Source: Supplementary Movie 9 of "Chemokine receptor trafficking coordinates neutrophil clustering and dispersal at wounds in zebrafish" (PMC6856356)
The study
The authors cut the fin of living, anaesthetised zebrafish larvae about 3 days old with a scalpel, film the neutrophils that respond, and test how the handling of two chemokine receptors, Cxcr1 and Cxcr2, relates to neutrophil behaviour.

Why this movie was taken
It compares three versions of Cxcr1, each expressed in neutrophils (lyz promoter) of larvae lacking their own cxcr1. Left: normal Cxcr1-FT. Middle: Cxcr1-ala-FT, with the serines of the receptor's C-terminal tail replaced by alanines. Right: Cxcr1-chim-FT, with the tail replaced by that of Cxcr2. Green is superfolder GFP fused to the receptor, so it shows where the receptor is; it is dimmed in acidic compartments. The tag's red part is not shown. W = wound. Confocal imaging, one frame every 30 s; the printed clock, in minutes, runs from 120 to 170, starting about 2 h after wounding. The right panel is blank in the last frame. Scale bar 32 µm.

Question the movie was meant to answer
How is each version of the receptor distributed within neutrophils near the wound?

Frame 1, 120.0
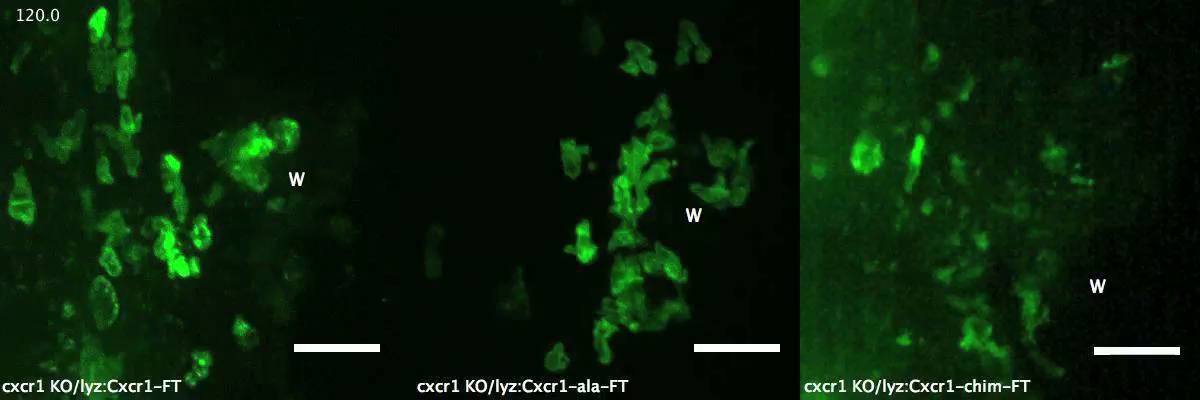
Neutrophils have already gathered at the cut fin 2 h after wounding, and the question now is where each keeps its Cxcr1. These cells crawl through tissue guided partly by Cxcl8-family chemokines, which Cxcr1 and Cxcr2 sense at the plasma membrane. In many chemokine receptors, ligand binding leads kinases to phosphorylate serines and threonines in the C-terminal tail; arrestins then bind, curb signalling and promote endocytosis. Replacing the serines with alanines, or swapping in the Cxcr2 tail, therefore tests whether the tail controls Cxcr1's removal from the surface. Because the larvae lack their own cxcr1, the tagged version is the only Cxcr1 these neutrophils carry.

With normal Cxcr1, distribution is mixed. Most cells with receptor-rich outlines, including a larger one with a beaded rim, lie in the brighter band of trunk tissue behind the fin, probably the caudal haematopoietic tissue where neutrophils reside, so they may never have been recruited. Cells in the fin beside the wound hold bright patches and spots, possibly endosomes. Cxcr1-ala neutrophils are packed in a band near the wound, many with continuous edges and a smoother signal, which suggests surface retention, though overlapping cells blur membrane and interior. Cxcr1-chim cells are dimmer against high background; a few show outlines, but most cannot be judged. Dim signal could mean low expression or receptor in acidic compartments, where GFP fades.

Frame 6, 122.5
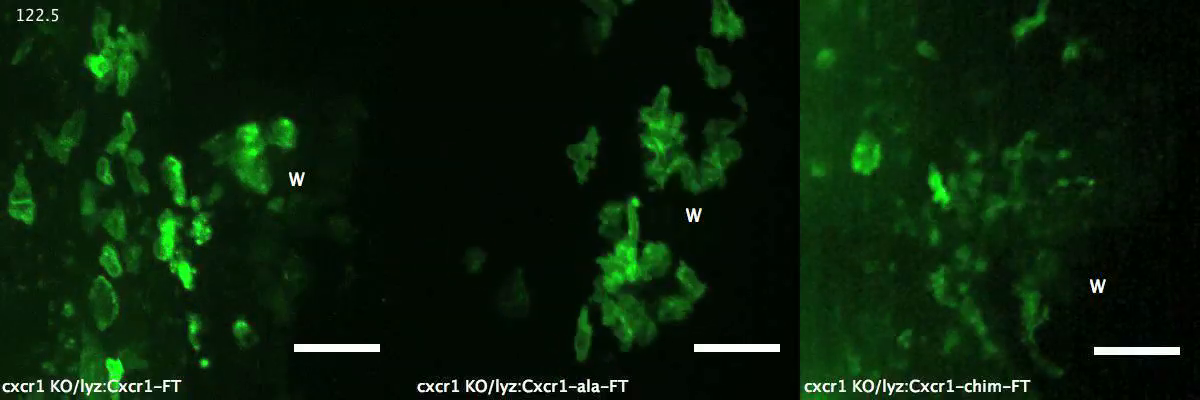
Cxcr1-ala neutrophils are actively crawling and regrouping, and within 2.5 min their band beside the wound has split into two clusters with a gap between them. One cell briefly rounds up and then spreads again, while another stretches into a thin strand with a bright tip, perhaps a retracting tail where membrane is folded. Many keep smooth, edge-weighted signal through these shape changes, which strengthens the case for surface retention, though fresh overlap within the clusters still hides membrane detail.

Normal-Cxcr1 neutrophils mostly hold their places: the clump beside the wound keeps its bright patches, and the large cell farther away keeps its rim. A few others shift or change shape. In the chimera, one bright elongated signal divides into two adjoining bodies at 121, then regathers as a single shorter body about 12 µm nearer the wound, so it is either one bending cell or two in contact; its rounder neighbour stays. Receptor location remains hard to read.

Persistent surface receptor could sustain chemokine sensing and movement, but differing local cues or neighbours could also explain this mobility.

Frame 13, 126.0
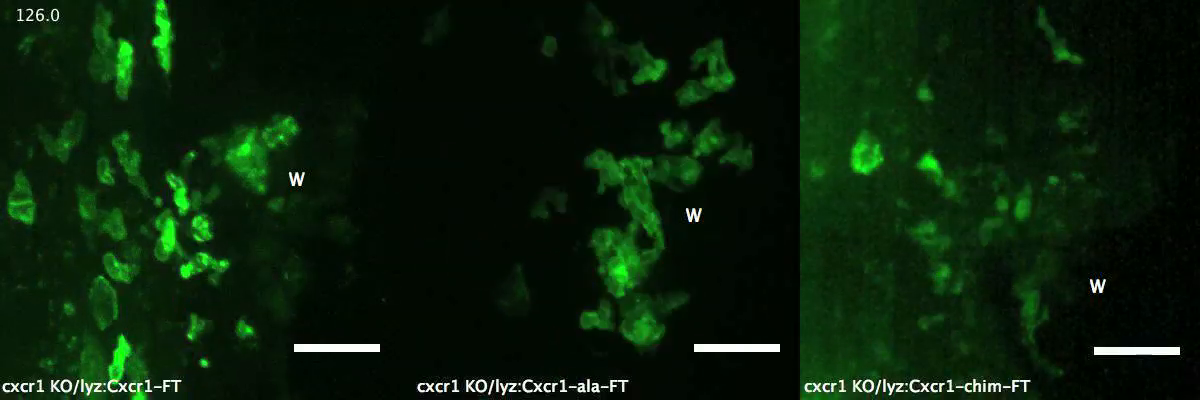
Cxcr1-ala neutrophils rejoin their two clusters, so the gap seen at 122.5 was a brief rearrangement. The strand with the bright tip shortens into the lower cluster over about 1.5 min, supporting the idea of a retracting tail, in which neutrophils typically use actomyosin contraction to pull in the rear. Meanwhile, a neighbouring cell stretches toward the upper cluster, and by 126 elongated cells bridge the gap. Signal still follows their edges and thin processes, consistent with receptor staying on the surface as the membrane is remodelled. Clustering could reflect attractants released by neighbours, but a shared wound cue would also fit.

Normal-Cxcr1 neutrophils also move: a bright elongated cell enters the view away from the wound, and a crowded group loosens, revealing both outlines and internal spots. The clump beside the wound and the beaded-rim cell stay put.

The bright chimera body branches at 123, then parts from a dimmer companion and draws back about 8 µm by 124, ending compact. Its mean brightness falls only about 10%, so its smaller size fits a change of shape or two cells separating better than receptor fading in acidic compartments.

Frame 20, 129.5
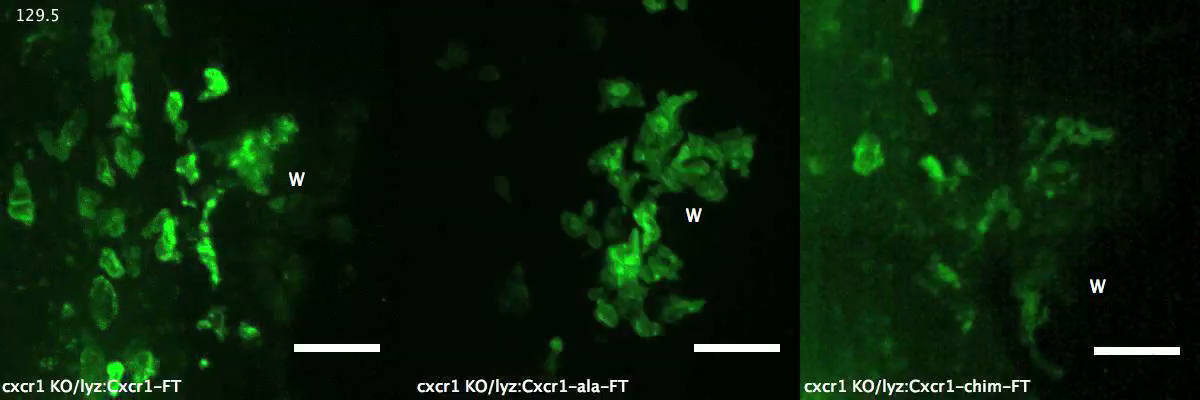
Cxcr1-ala neutrophils keep converging. Cells that lay apart beyond the upper cluster stretch into a chain and join it by about 128, then draw into a broader group, while the link to the lower cluster narrows. This suggests active recruitment, probably toward a local attractant, though contact between cells could also hold them together. Visible edges and extended processes carry fairly continuous receptor signal, again favouring surface retention; bright interiors may be stacked membranes or internal receptor.

Normal-Cxcr1 neutrophils move too. The bright elongated object resolves into two cells: one turns toward the wound and rounds up, the other nearly stops. Nearby, a cell or adjoining cells form a thin, beaded strand, which fits receptor in vesicles but could equally be folded membrane. The wound-side clump stays.

An elongated chimera cell crawls to join others near the wound, so this receptor does not prevent migration. The compact bright chimera cell holds its place until about 129, with almost unchanged brightness.

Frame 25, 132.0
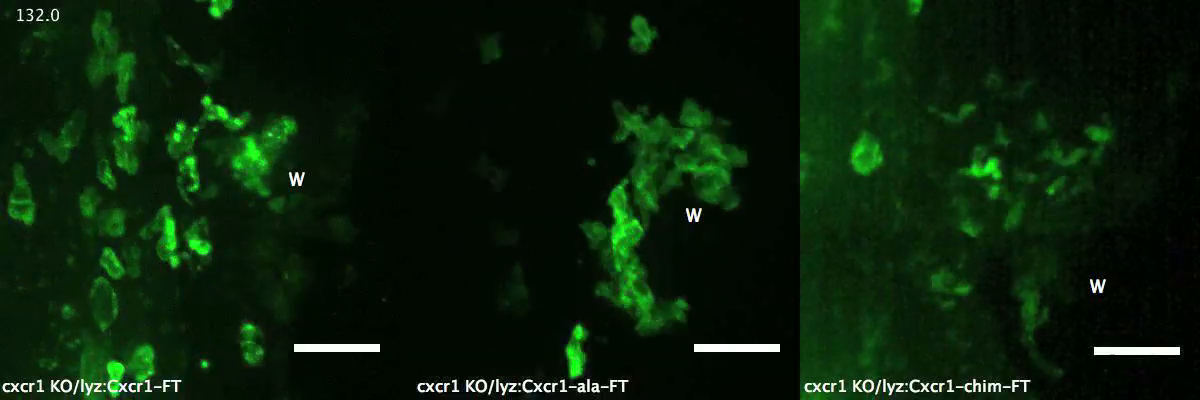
Cxcr1-ala neutrophils pull apart and then knit together again. The narrow link thins at 130 and breaks by 130.5, an elongated cell spans the gap at 131, and by 132 the lower cells have drawn into a continuous column joined to the upper group. A thin process arching to a rounded cell near the wound at 131 is gone 30 s later, fitting fast protrusion or tail retraction. This repeated splitting and rejoining suggests crawling on a shared attractant rather than firm adhesion. Signal still follows edges and processes, but the packed column now hides membrane from interior.

The beaded normal-Cxcr1 strand breaks up within 30 s: its lower part becomes a compact cell, and its upper part draws into the wound-side clump by 131.5. A bright neighbour stretches toward that clump by 132; several cells here show distinct spots, favouring vesicular receptor over a smooth surface layer.

The bright chimera cell now crawls roughly 20 µm toward the wound, so its earlier halt was only a pause. Its signal is patchy, without a clear rim.

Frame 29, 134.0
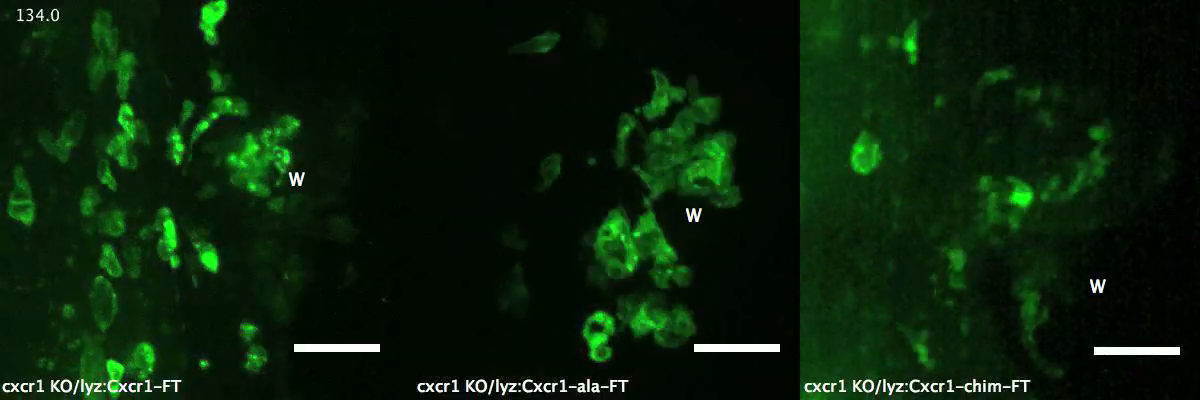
Cxcr1-ala neutrophils break up the column they had just formed: by 133 it has split into a middle and a lower group, with thin processes still reaching toward the upper one. A join that lasts about a minute again argues for crawling cells in transient contact, not firm adhesion. The split also separates overlapping cells, and by 134 several middle and lower cells show bright outlines around darker interiors. The bright elongated cell below curls and becomes ring-like beside a smaller ring. This is the clearest support yet for surface-weighted receptor, although a few bright spots remain, and the ring could be a folded cell or neighbouring cells instead of one rounded cell.

The normal-Cxcr1 clump takes in a recruit: the bright cell that was stretching toward it makes contact at 132.5 and merges by 133.5. The clump then reshapes, as one of its cells reaches toward the cut edge and rounds up by 134, and discrete spots stand out across it. Behind it, a beaded cell follows along an arc, trailing a thin tail. These spots fit vesicular receptor, while many cells farther away hold position and retain outlines.

The bright chimera cell advances roughly another 15 µm toward the wound and compacts. Its brightening may reflect rounding or focus, so it does not establish where the receptor sits.

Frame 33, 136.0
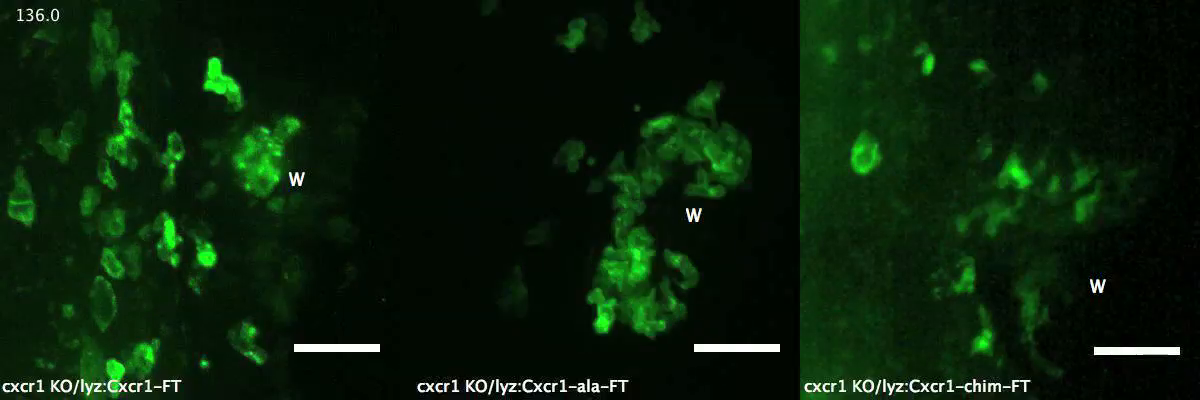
Cxcr1-ala neutrophils regroup again: the middle and lower groups merge within about a minute, their contact with the upper group parts at 135.5, then by 136 a chain of crawling cells spans that gap and the upper group has loosened into an arc. The bright ring opens and collapses into a compact cell, so it was probably a curled cell or neighbouring cells enclosing a space; that weakens it as evidence for surface receptor. Separated cells still carry fairly continuous signal into their edges and processes, but spots within the lower cluster at 135.5 could be internal receptor or overlapping membrane.

Normal-Cxcr1 cells are recruited too. The beaded strand draws into the wound-side clump, and a very bright cell follows, covering roughly 20 µm in 2 min. The clump stays put with conspicuous spots, again favouring vesicular receptor there.

The bright chimera cell spreads into two lobes at 135, then gathers again by 136 about 10 µm away, moving along the wound side rather than toward it; it stays bright but has no clear rim. Another chimera cell stretches and then shortens toward the wound. The chimera therefore permits crawling, but its location remains unresolved.

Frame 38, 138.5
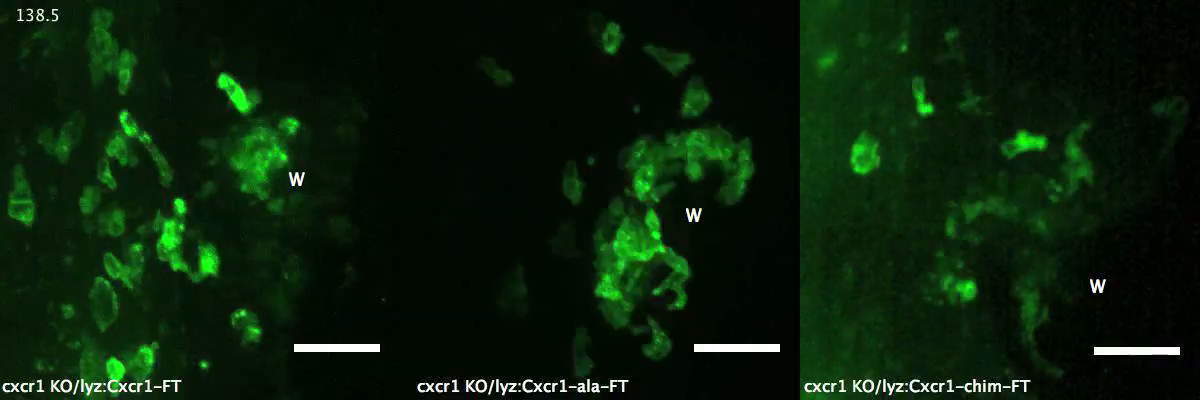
Cxcr1-ala neutrophils keep remodelling their swarm while more cells approach: two outlying cells each crawl about 15 µm toward the upper group in 2.5 min. The bridge to the lower group thickens into a column by 138, then narrows almost to a break. On the wound-facing side, cells spread into a pointed sheet, then form an elongated loop that opens by 138.5; as with the earlier ring, the loop probably encloses a space between cells. Fairly continuous signal on its arms fits receptor on the surface, but thin processes also squeeze membrane and cytoplasm together.

One or more normal-Cxcr1 neutrophils extend a thin beaded strand, which resolves into an elongated cell with visible edges, so some of those beads may be folded membrane instead of vesicles. The wound-side clump keeps its spots, and the bright cell nearby stretches but nearly stalls.

Chimera neutrophils briefly line up in an arc, then its lower end draws into a compact, spotted group. Those spots hint at internal receptor, but dim overlapping cells prevent a firm call.

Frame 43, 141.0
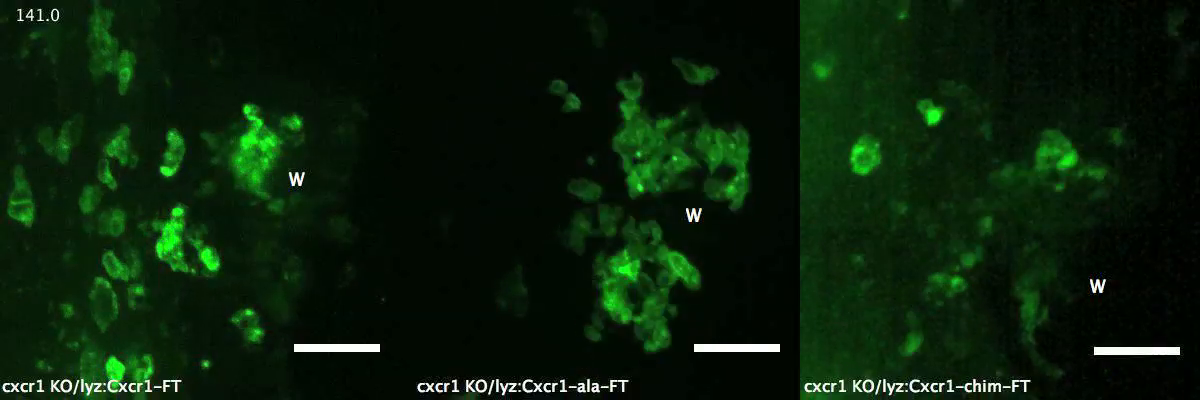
Cxcr1-ala neutrophils reorganise again: bridging cells stretch into a thin link between the groups by 139.5, then draw toward the upper group as a tapered column. The gap reopens by 140.5, although dimmer cells lie within it. The upper group broadens, and the lower cells curve around an open space. An outlying cell crawls roughly 25 µm toward the swarm, consistent with continuing attraction. Many visible edges still carry receptor, but the upper group shows distinct spots at 141, so some internal receptor, or folded membrane, remains possible.

The bright normal-Cxcr1 cell near the wound-side clump rounds up and joins its edge by about 140, so its stall was brief. Farther back, the thin beaded cell shortens into a compact cell with both edge signal and spots, suggesting a mixed distribution.

A bright chimera cell advances toward the wound and by 141 shows an edge-weighted outline, while the spotted group disperses. This favours some surface chimera, although adjoining cells could mimic a rim.

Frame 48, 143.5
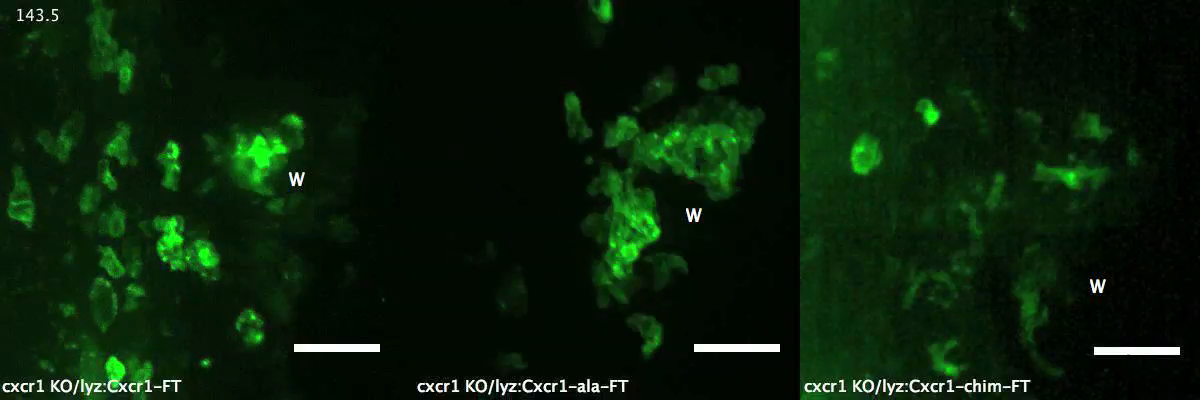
Cxcr1-ala neutrophils close the gap again, this time as the lower group shifts bodily toward the upper one. Its open curve collapses by 142 as cells stretch into a column linking both groups, and by 143.5 most of its cells have packed into a compact mass about 20 µm nearer, leaving a few behind. Such coordinated movement fits a shared or neighbour-derived attractant. A thin process trails from the column's rear at 143 and is gone 30 s later, probably by tail retraction. Many bright points now dot the upper group, so internal receptor or stacked membrane remains possible beside the edge signal.

Normal-Cxcr1 cells tighten: one projecting from the wound-side clump draws into it, and the beaded group behind compacts. A more isolated cell nearby keeps distinct spots, favouring vesicular receptor.

The outlined chimera cell gives way to branched, then narrow, elongated signal by 143, weakening that rim as evidence for surface receptor; a rounder cell farther back still shows an edge.

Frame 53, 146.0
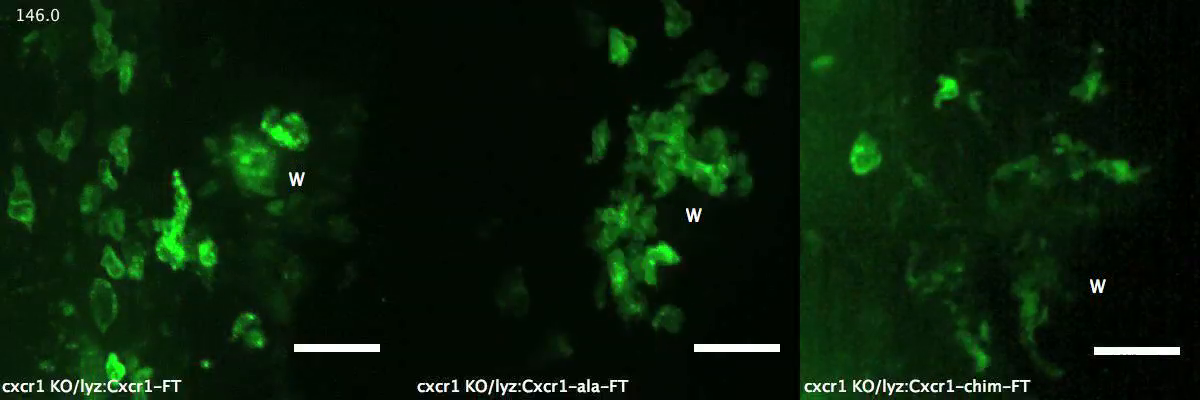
Cxcr1-ala neutrophils complete the join, forming one continuous arc by 144-144.5, then disperse from its lower end: individual cells separate by 145, and from 145.5 only a narrow bridge connects the remaining lower cells to the upper group. As the packed mass loosens, separated cells show signal reaching their edges, which favours surface receptor. The bright points nevertheless persist at much the same density, so overlap alone does not readily explain them, and some internal receptor remains possible.

A very bright normal-Cxcr1 cell stretches out of the wound-side clump, rounds up at its wound-facing margin by 145, then spreads beside a neighbour with clear spots. The clump left behind is much dimmer, so some brightness I attributed to a stationary clump came from this mobile cell, probably the one that joined at about 140. Farther back, another cell elongates into the beaded group and trails a beaded tail, which could hold vesicles or folded membrane.

The narrow chimera signal advances along the wound side, while the compact bright cell briefly extends a process. The rounder cell keeps its edge signal, so some chimera may remain at the surface.

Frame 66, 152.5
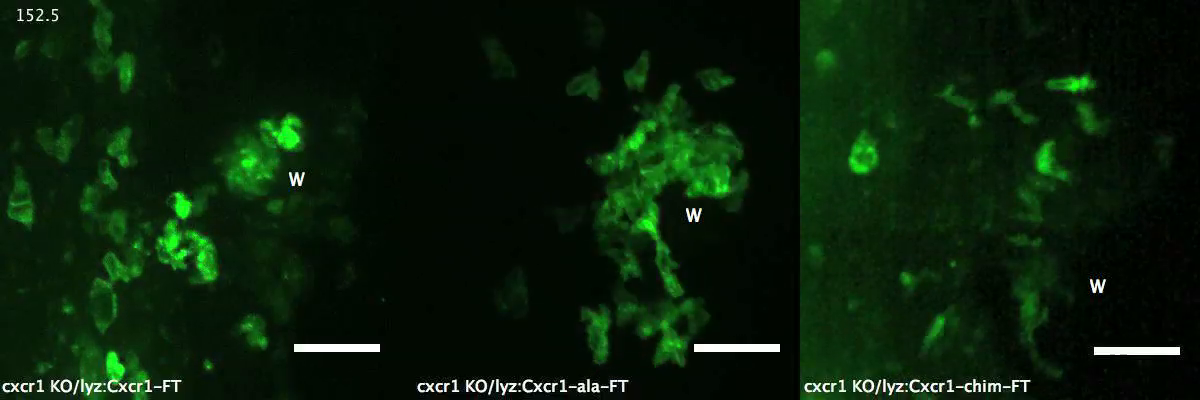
Cxcr1-ala neutrophils part and then tilt the balance toward the upper group. The narrow bridge between the groups breaks at 147.5-148, and within 30 s the lower cells have stretched into a column that spans it. The middle cells then join the upper group by 152 while others stay behind, leaving a gap below. A bright cell enters that gap by 151.5, and by 152.5 a thin strand trails from the upper group, probably a stretched cell or tail. Its continuous signal fits surface receptor, though dense packing hides membrane elsewhere.

In normal-Cxcr1 neutrophils, the beaded "tail" lasts beyond 151.5, then gives way to a compact body above a spotted, ring-like group. It was therefore probably a separate cell, not a retracting tail. The spots persist, favouring vesicular receptor.

The compact chimera cell elongates and crawls roughly 45 µm toward the wound side, with no clear rim. Another bright cell nears the cut edge, then appears to turn back, perhaps searching or following a local cue. The stationary round cell keeps an edge around a darker interior, but it lies in the trunk tissue behind the fin, so it shows what an unrecruited cell may look like rather than how receptor sits in cells at the wound.

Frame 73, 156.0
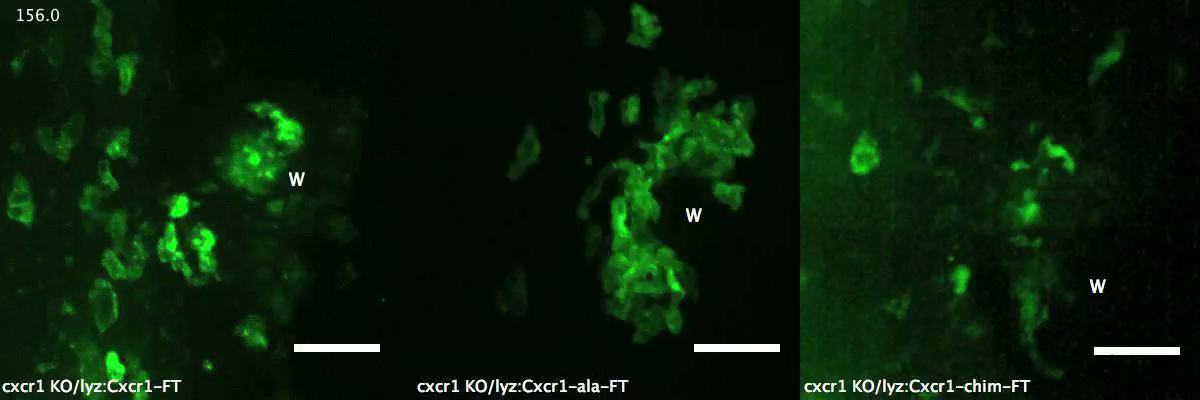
Cxcr1-ala neutrophils cycle through separation and rejoining once more. The strand breaks by 153: its bright tip stays with the upper group, while the rest becomes a compact cell that joins the lower group by 153.5, so the strand was probably a stretched migrating cell rather than a tail. Elongated cells bridge the reopened gap by 154, and the lower group then packs beneath a bright linking cell. An outlying cell crawls about 35 µm alongside the swarm, roughly 10 µm/min, consistent with a guidance cue. Signal still reaches edges and thin processes, favouring surface receptor, though packing hides interiors.

In normal-Cxcr1 neutrophils, the ring-like group opens into separate spotted bodies, so it was several cells; persistent spots favour vesicles. The bright wound-side cell stretches into a hook by 156, while most cells farther back stay put.

Bright chimera signal near the cut edge draws out by 155 and separates: one elongated cell heads away, another joins cells nearer the middle of the wound side. Rims remain unclear in these moving cells.

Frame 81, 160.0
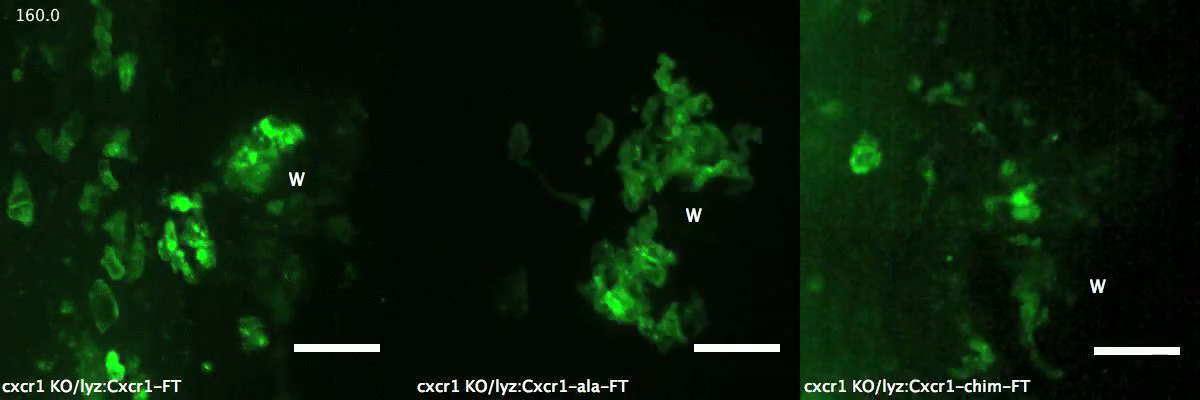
Cxcr1-ala neutrophils split their swarm again: the column parts by 157.5, a tapered process on the upper group is gone by 158, and the lower cells loosen before repacking. While loosened, several show bright edges around darker interiors, again favouring surface receptor, though some dark areas are probably spaces between cells. Two outlying cells respond differently. One joins the upper group by 158.5; another draws out until, by 160, a thin strand about 35 µm long connects its rounded body to a small spread tip near the gap. This is probably a leading edge advancing ahead of a lagging rear, although two cells could be touching. Receptor signal runs along the whole strand.

The bright normal-Cxcr1 hook briefly extends a beaded process at 157.5, then draws back against the wound-side clump. Spots persist there and in the beaded group.

Chimera cells converge midway along the wound side into a bright, compact group without clear rims, while the stationary round cell in the trunk keeps its edge. Activation, location or cell type could each account for that difference, and overlap at the wound hides any rims there.

